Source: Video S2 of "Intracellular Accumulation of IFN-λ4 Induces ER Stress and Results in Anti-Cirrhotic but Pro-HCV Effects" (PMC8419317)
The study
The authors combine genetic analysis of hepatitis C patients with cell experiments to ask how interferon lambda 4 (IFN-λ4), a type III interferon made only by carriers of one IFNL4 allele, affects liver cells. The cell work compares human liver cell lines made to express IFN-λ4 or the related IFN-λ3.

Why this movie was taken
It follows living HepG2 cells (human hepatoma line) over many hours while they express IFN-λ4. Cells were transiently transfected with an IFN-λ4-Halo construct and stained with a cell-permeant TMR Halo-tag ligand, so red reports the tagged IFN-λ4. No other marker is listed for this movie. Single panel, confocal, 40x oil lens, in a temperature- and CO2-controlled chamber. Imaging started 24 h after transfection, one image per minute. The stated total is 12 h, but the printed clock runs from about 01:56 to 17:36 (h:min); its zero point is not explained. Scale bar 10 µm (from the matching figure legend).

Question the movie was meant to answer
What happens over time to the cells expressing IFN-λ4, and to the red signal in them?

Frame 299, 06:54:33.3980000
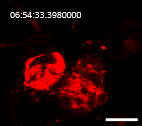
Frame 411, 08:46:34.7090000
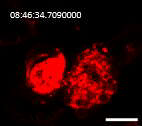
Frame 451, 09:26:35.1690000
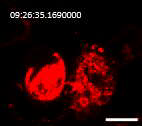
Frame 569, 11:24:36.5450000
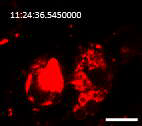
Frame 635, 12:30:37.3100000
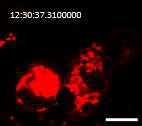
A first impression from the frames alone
IFN-λ4 is retained for hours as a nearly stationary granular scaffold in a cell that probably ruptured. Seen: after the collapse at about 06:40 the cell stays strongly labelled, and its coarse granules and clumps change slowly for about 9 h. Established: soluble protein normally escapes when the plasma membrane opens. Inference: much of the IFN-λ4 may be aggregated, bound to membrane or trapped in resealed ER fragments. A dying producer could then become a depot of this interferon instead of releasing it. Rupture itself is not shown, so a surviving, injured cell would explain retention equally well.

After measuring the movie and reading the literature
Interferon stays inside cell after giant membrane blister
In one filmed liver cell making tagged interferon lambda 4, a giant and nearly unlabelled membrane blister swelled and shrank back within about ten minutes, and the cell kept its red label for the remaining eleven hours; whether it died, and what held the protein in place, was not tested.

What is missing comes first: nothing in this movie tests membrane permeability, protein solubility, organelle identity or death, and everything below rests on one cell, one bleb and one movie. The only companion movie has no collapse.

At frames 283-285 the smaller cell throws out a membrane bleb about 11 µm wide. The source figure shows it at 6:38-6:44, and the supplement speaks of rupture. Red in a fixed box around the cell is 178 during the event, 275 by frames 341-400 and 352 at the end, against 273 early. Retention is therefore real within one optical section. Against a perfect account, brightness per pixel fell from 158-174 to about 119 before and around the bleb, and the late rise is unlikely to be protein gain after a 15-minute dye step. Focus or cell shape probably contributes.

The bleb lumen is the informative detail. Pixels at its centre read 2.9, then 4.3, against 2.0±0.8 in the same place beforehand and about 105 in cytoplasm. Freely soluble protein should have entered. The simplest inference is that most IFN-λ4 was already bound or enclosed, in line with ER retention and lysosomal location. The inference is limited: the second value is above background, black is clipped, dilution or leakage would look similar, and one panel of Fig. 2A shows partly diffuse IFN-λ4.

'Nearly stationary' is half right. Flow falls from 0.05 to about 0.02 µm/min, and frozen compression blocks do not explain it. Two cruder measures show this weakly or not at all. Motion still grows with lag, and two later episodes approach earlier values. A moving neighbour may cause the first; a cavity opens during the second with little neighbour change.

Rupture is unproven. Smooth retraction and refilling fit a sealed cell, since normal blebs also retract slowly; lasting slowing fits a corpse. I cannot choose. If it is a corpse, pyroptotic corpses that lose soluble proteins but keep organelles are the nearest precedent. The depot idea is untested and weakened by the low activity of intracellular IFN-λ4.

The paper displays persistence without comment in the passages I read. What remains new is a single measured example of an expected kind. An impermeant dye, a soluble cytosolic protein, an ER-lumen marker and Control-Halo, imaged over several collapses, would settle it.

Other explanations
(1) Permeabilised corpse retaining organelles, 0.5, compatible with the explanation above. For: abrupt collapse, lasting slowing; precedent in pyroptotic corpses. Against: ordered bleb retraction; cavity opening at 841-861 with little neighbour change. Needs an impermeant dye; absent.
(2) Surviving injured cell, 0.5. For: bleb retracts slowly and refills, as ordinary blebs retract more slowly than they expand. Against: motion stays low for hours, lowest at the end (0.15 um per 60 min).
(3) Insoluble aggregates as main cause, 0.2. For: misfolding inferred in print. Against: rings around holes look like organelles. Needs FRAP or solubility test; absent. May coexist within ER.
(4) Soluble label diluted or lost from the bleb, 0.2. For: clipping and slight lumen signal. Against: no lasting fall in the cell total.
(5) Focus or geometry accounts for the apparent stability, 0.15. For: total rises to 352 although Methods give a 15-min dye step, and one section is imaged. Against: cell totals are only weakly coupled, r 0.15.
(6) Compression freezing, under 0.03.
(7) Depot of active interferon, about 0.03: intracellular IFN-λ4 was at least 100 times weaker than secreted; release and activity not measured here.

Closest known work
Nearest: PMC10611922 (passages opened): in pyroptotic corpses soluble proteins leave while LAMP-1, SMAC and histone stay over a 3-h course. Same principle; different cells, death mode and cargo. PMC8360984 (passages opened): IFN-λ4 is ER-retained, poorly secreted and intracellularly at least 100 times weaker; bulk Huh7 assays, no collapse filmed. PMC8419317 (passages and Fig. 2 opened): the same cell, bleb and persistence are displayed, not discussed. PMC7817837 (passages opened): ordinary DLD1 blebs retract more slowly than they expand. PMC12401683 (abstract only): NINJ1 and apoptotic vesicle rupture. Left as new: one uncontrolled example with IFN-λ4 cargo, with quantified retention, slowing and late rearrangement.

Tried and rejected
Raw frame difference as motility: 17.5-25.6 in all periods, with no clear slowing; it is dominated by noise and was replaced by lagged flow. Texture correlation: slowing only in part; 60-min values 0.21-0.40 before and 0.35-0.79 after overlap. Whole-field low-intensity area to find other blebs: not specific, so bleb count rests on sight. Left cell as bleaching reference: 13-56% saturated. Ring tracking: may have hopped between rings. Video_1 as mobility control: interval not established. Earlier background box near a faint neighbour was replaced by same-pixel background. Searches found no direct report; absence there is not proof.

